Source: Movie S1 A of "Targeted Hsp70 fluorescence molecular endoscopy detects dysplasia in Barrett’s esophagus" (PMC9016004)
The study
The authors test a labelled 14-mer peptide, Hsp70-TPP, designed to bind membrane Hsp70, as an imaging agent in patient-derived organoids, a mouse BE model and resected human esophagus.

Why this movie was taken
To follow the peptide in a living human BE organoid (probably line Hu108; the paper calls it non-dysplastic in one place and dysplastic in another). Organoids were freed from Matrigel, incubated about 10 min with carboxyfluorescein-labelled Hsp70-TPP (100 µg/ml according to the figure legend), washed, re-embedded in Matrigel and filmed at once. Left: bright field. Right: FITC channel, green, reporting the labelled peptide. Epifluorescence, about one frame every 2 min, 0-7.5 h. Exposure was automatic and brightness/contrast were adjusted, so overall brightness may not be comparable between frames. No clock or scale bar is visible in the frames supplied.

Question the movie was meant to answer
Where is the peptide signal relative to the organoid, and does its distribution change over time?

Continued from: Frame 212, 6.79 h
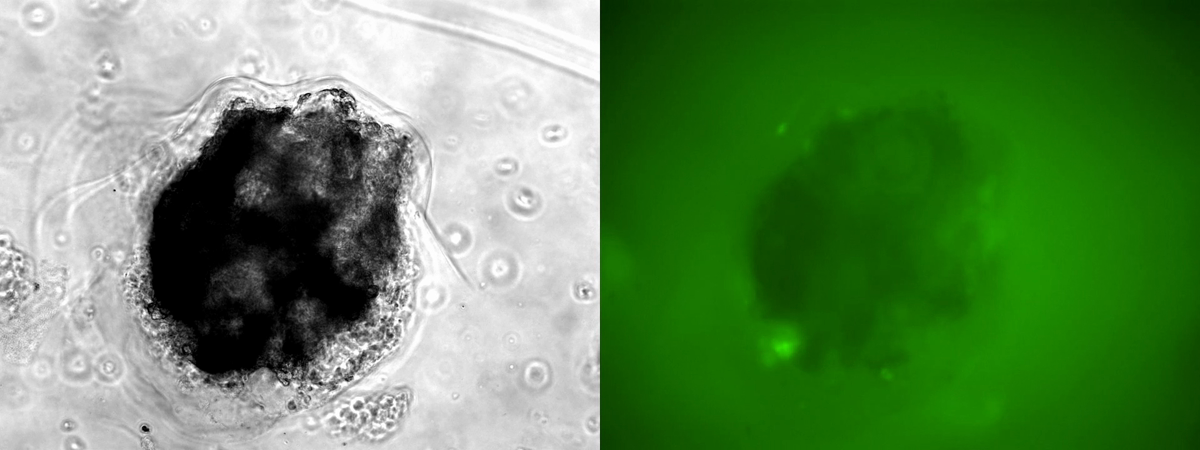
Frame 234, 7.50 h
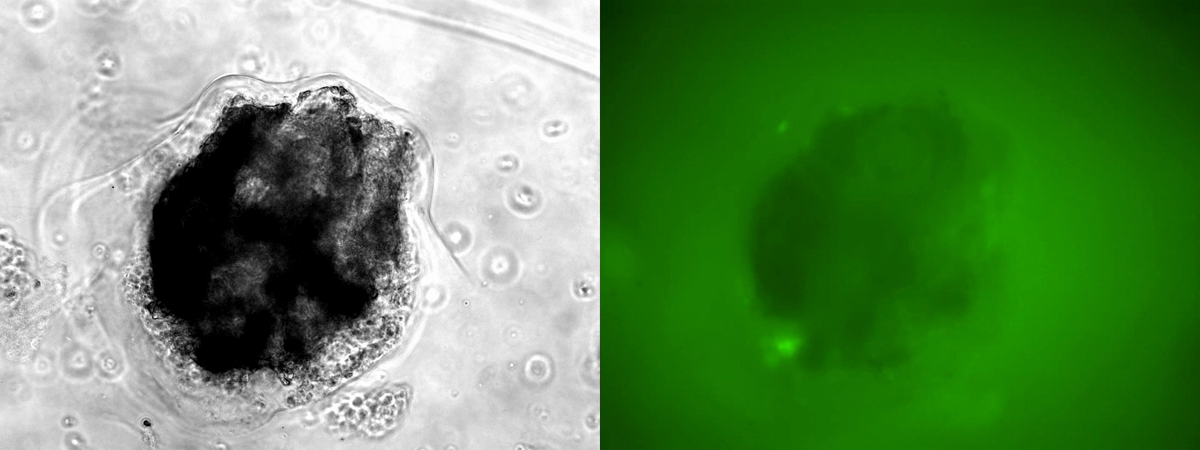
The organoid ends the movie with its strongest peptide signal still held by the lower-left peripheral group. That group keeps its place in the tissue and its size, dimming only slightly, while a small patch farther along the lower edge holds until the last several minutes and then fades. Peptide loss could contribute to that late fade, but the whole field shifts in the final frame, so refocusing cannot be excluded. The upper-left speck persists and the right-hand rim spots stay visible, which weakens the idea of steady focus drift.

The tissue barely changes: the core's pale areas keep their arrangement, so the loosening I suggested earlier does not visibly continue. The left-flank border draws back slightly.

Over 7.5 hours, label stays patchy and mainly peripheral, losing contrast without visibly spreading inward. This fits bound or enclosed peptide, but cannot show Hsp70 specificity, internalization or whether the labelled cells are alive. The opaque core may also hide signal.

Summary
This Barrett's organoid is a dense, folded mass, probably packed epithelium and retained material, bordered by rounded, granular cells. Hsp70-TPP should bind membrane Hsp70 and, in some tumor cells, be internalized. At 0 h it marks only a few patches, mainly where core and rim meet. By 1 h more of the periphery is visible, though focus and automatic exposure may have revealed existing label.

From about 1 to 3.4 h the main groups keep their places, including across focal jumps near 2.4 and 2.7 h, so the peptide is probably bound, enclosed or trapped. After that, individual patches lose signal at different times, often within minutes (near 3.5, 3.85, 4.0, 5.1 and 6.2 h). A last focal jump at 4.1 h confuses some comparisons. Haze rises, with a step at about 4.65–4.85 h that lifts gel, core and labelled cells together. At 7.5 h one lower-left group dominates; weak right-hand rim spots and an upper-left speck remain.

In the first hour the organoid spreads: its core darkens and its lower edge, rim and the nearby gel move outward. The core then changes slowly, while a clear space opens between it and its left-flank border until about 5–6 h, and partly recedes.

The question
The movie answers this partly. Peptide signal is patchy and mainly peripheral, concentrated at the core–rim border (0 and 1.35 h). The main groups hold their positions at 3.67 h, but by 4.86 and 7.50 h most have lost contrast and one lower-left group dominates. The visible pattern therefore changes from several patches to few, without visible inward spread.

Whether peptide moved is unclear. Focal jumps, bleaching, exposure and contrast adjustment could explain much of the general fading, but not easily the abrupt losses from single patches while neighbours stay steady. Those suggest cells leaking or shifting out of view. The opaque core may hide signal. The movie cannot show membrane binding, internalization or Hsp70 specificity, because cell outlines are unresolved and no control peptide is shown; the legend's "progressive internalization" is not resolved here.

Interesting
Peptide retention differs greatly between cell groups, and several small spots vanish in a few minutes. The lower-left group, which lies over a clump of rounded cells, outlasts the rest and shifts with the tissue near 6.8 h. Spots may vanish when a cell's membrane ruptures and enclosed peptide escapes; the survivor may display more Hsp70 or trap peptide better. I am confident of the unevenness and abruptness, not the cause. Confocal stacks with a viability dye, surface Hsp70 antibody and scrambled peptide would test this.

The granular rim broadens during the first hours as its outer border moves outward, while many of its cells carry little detectable label. Rim cells may be loosening after removal from Matrigel, or the organoid may be flattening as it settles. Confidence is good for the outward movement, low for cause. Side-view imaging, E-cadherin imaging and organoids left in gel would help.

The left-flank border lifts away until its gap from the core is more than three times that at 1 h, while the core's edge there stays put, then partly recedes. Fluid may collect outside the epithelium, or gel may separate and relax. I am sure of the movement, unsure of its origin; it gives no sign of epithelial pulling. Beads in the gel, a fluid tracer and cell-free gel would separate these.

